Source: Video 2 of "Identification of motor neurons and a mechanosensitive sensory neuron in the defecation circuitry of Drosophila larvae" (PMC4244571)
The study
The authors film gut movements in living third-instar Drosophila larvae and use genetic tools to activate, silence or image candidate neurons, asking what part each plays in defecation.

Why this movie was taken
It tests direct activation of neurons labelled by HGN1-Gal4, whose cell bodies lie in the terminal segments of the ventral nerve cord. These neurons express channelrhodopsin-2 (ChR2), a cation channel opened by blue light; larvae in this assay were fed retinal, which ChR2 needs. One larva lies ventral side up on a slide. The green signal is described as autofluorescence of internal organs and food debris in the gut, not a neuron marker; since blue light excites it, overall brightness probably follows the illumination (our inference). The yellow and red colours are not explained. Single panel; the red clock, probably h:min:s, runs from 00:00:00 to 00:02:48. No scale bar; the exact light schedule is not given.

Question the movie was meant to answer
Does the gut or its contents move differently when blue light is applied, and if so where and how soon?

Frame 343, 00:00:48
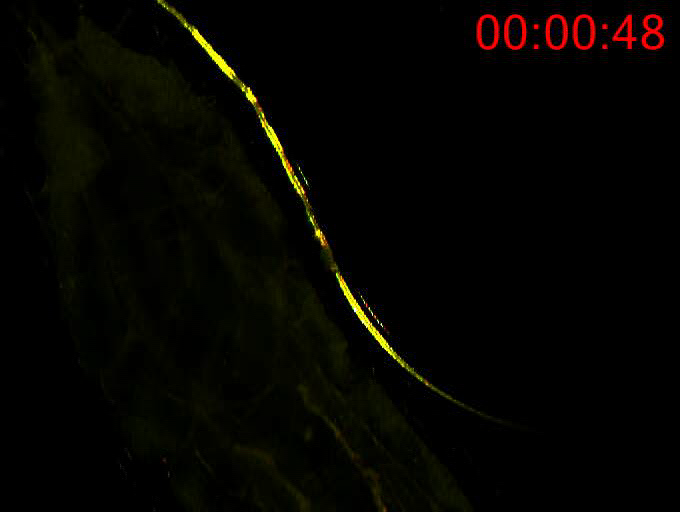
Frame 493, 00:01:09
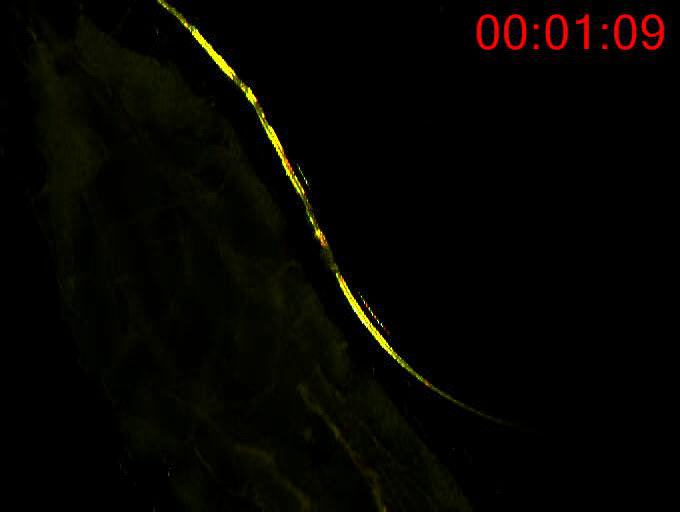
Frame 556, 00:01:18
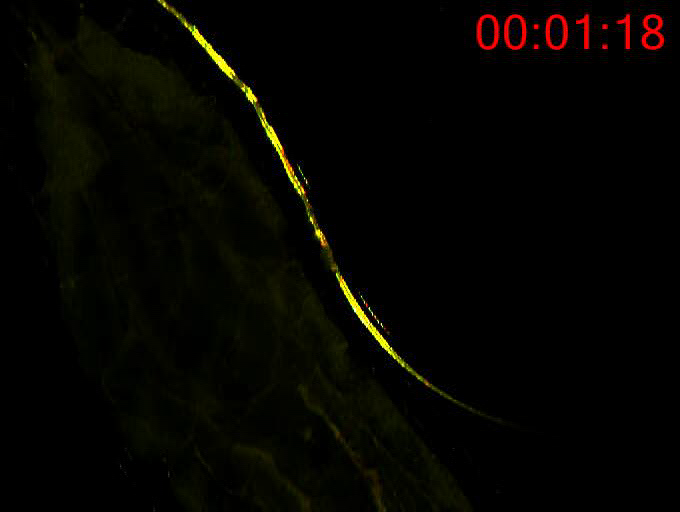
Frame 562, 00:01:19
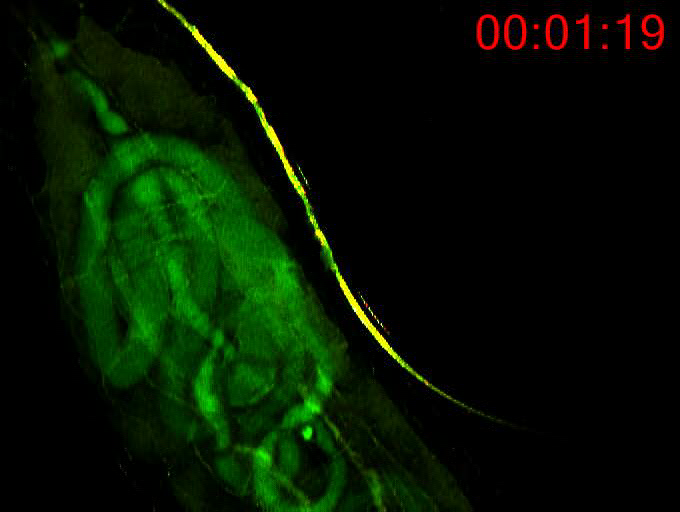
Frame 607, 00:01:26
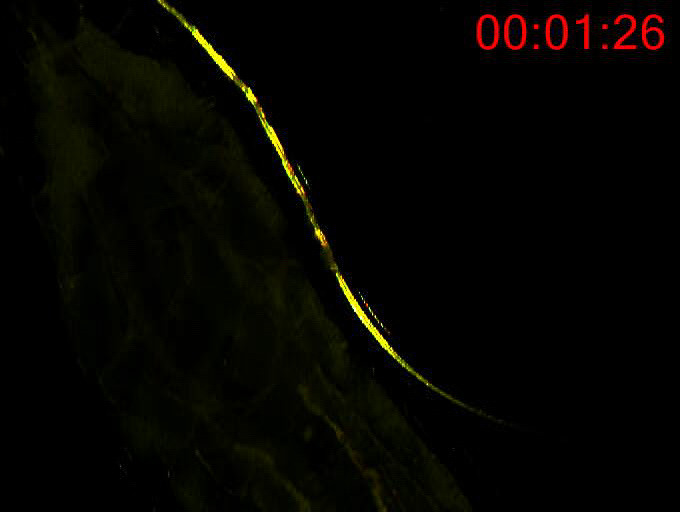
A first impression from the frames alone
Squeeze onsets are evenly spaced at about 38-39 s, even when the light returns early. From the notes' clock readings, squeezes begin at about 0:43, 1:22, 2:01 and 2:39, giving gaps of about 39, 39 and 38 s (each uncertain by about 1 s). Light returns at 0:40, 1:19, 1:58 and 2:29, giving gaps of 39, 39 and 31 s. Only the fourth period separates the two timings, and there the hindgut keeps the squeeze-to-squeeze interval, waiting about ten seconds instead of following light by three. The notes called this squeeze late, but relative to the previous squeeze it is on time. Inference: the hindgut or its motor circuit may have an intrinsic cycle of about 39 s, a cycle entrained by the earlier light periods, or a refractory period after each squeeze that HGN1 drive cannot override. A free-running cycle would make the three-second delays a coincidence of illumination schedule. Only one interval tests this.

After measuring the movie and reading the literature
Early light did not hurry one gut squeeze
In one fly larva whose gut nerve cells can be switched on with blue light, three of three gaps between gut squeezes lasted 38-39 seconds, close to the larva's known natural rhythm, and the one time the light came back early the squeeze still came ten seconds later.

What is missing comes first. This is one larva, with four squeezes, three gaps and one early light; the movie set contains no light controls and the light was not randomised. Cause cannot be tested here.

The timing itself is real. Each squeeze drives hindgut contents towards the anus. Movement begins at frames 305, 577, 855 and about 1126, so three of three gaps are 38-39 s. Light gaps are 39.2, 38.6 and 31.0 s. After the first three lights the gut moves within 2.3-3.1 s; after the fourth it takes 10 s. In the window when the earlier responses occurred, no zone of the hindgut, including the anal end, changes by more than 5.4 grey levels in light 4, against 16-64 in lights 1-3. Filling does not explain this, since squeeze 3 began equally empty.

The number is ordinary. The source paper reports a 38-s defecation cycle with matching PDF and HGN1 activity. It presents Video 2 as defecation shortly after light and does not mention the late fourth response. It says HGN1 light contracts the sphincter but not the hindgut, yet the movie shows a hindgut squeeze; Fig. 2D control rates are 15-25%, not zero. Some of what is filmed could therefore be spontaneous.

Is light irrelevant? A strict clock would need a squeeze at 0:04. A posture template finds none, and contents are unchanged across that dark gap (r=0.996). The template's dark sensitivity rests on a single event tail. With looser natural intervals, about 35-44 s in Fig. 1D and 26-83 s in Video 1, a first interval over 43 s is possible. Lights 2 and 3 also came 36 s after the previous squeeze, when one was nearly due, and light ended soon after each squeeze, as if an operator waited.

Other evidence cuts against an intrinsic timer as the cause of the even spacing: Videos 1 and 3 are much less regular, so evenly spaced lights may have set the first two gaps. About one in six HGN1 light trials fails in Fig. 2D, so one missed response could be chance. Fig. 5J shows HGN1 can be activated between spontaneous events, against an absolute block.

I still slightly prefer a mixture, with light advancing a squeeze that is nearly due (40%), over a spontaneous cycle (28%) or a failed or slow fourth response (28%). What is new is small: the known cycle shows through in the paper's own activation movie, and one early light did not hurry it. Light at random phases, scored under red light with retinal-free controls, would decide.

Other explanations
(a) Spontaneous cycle, light irrelevant (about 28%). FOR: paper's 38 s; Fig. 1D gaps about 35-44 s (my reading); Fig. 2D hindgut contraction with HGN1 light is near control level, yet the hindgut squeezes here; lights 2 and 3 fell when a squeeze was nearly due; P(no event before lights 2-4)=0.52 for 38±4 s. AGAINST: P(lags 2 and 3 both near 3.2 s)=0.04; P(three gaps within 1.3 s)=0.03; the first interval must exceed about 43 s (P 0.11 at SD 4, 0.006 at SD 2, 0.27 at SD 8); a strict 38.5-s clock needs a squeeze at 0:04 and none is detected. (b) Light triggers squeezes, but the fourth response failed or was slow (channel, neuron or muscle run-down, or chance), so the third equal gap is coincidence (about 28%). FOR: one late event only; Fig. 2D failures. AGAINST: lags 1-3 do not lengthen. (c) Low filling (about 3%): against, squeeze 3. (d) Misread onsets or splice (about 1%): excluded by kymograph and running clock. Confound for all: light goes off 0.3-3 s after each squeeze, as if the shutter was held open for it (inference), which alone would put all squeezes in light.

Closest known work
PMC4244571 (opened): nearest; same system, 38-s intrinsic cycle, light-evoked contraction. Left as new: only that Video 2's four squeezes sit at that interval and that its one early light gave no prompt response. PMC9120479 (opened by keyword only, no useful hit): worm enteric motor neurons follow an intestinal pacemaker; different animal. PMC4657007 (abstract only): worm locomotion co-resets with defecation cycle. PMC7293546 (abstract only): optogenetic HSN activation does not directly reduce worm defecation frequency. Six searches of the open-access subset found no test of phase-dependent light response in larval fly defecation.

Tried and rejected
Red-channel frame difference: too noisy, squeeze 4 did not stand out; replaced by posture template. Strict free-running 38.5-s clock: not supported (no squeeze detected at 0:04). Fixed 3-s lag for all four: rejected by light 4, including at the anal end. Filling as cause: not supported by squeeze 3. Jump at 1177-1179 is a whole-body shift. Automatic peak lists in Videos 1 and 3 mixed small or spurious peaks; only strong events used, picked partly by eye. Simulations assume normal intervals with guessed SDs, so they are only rough guides.

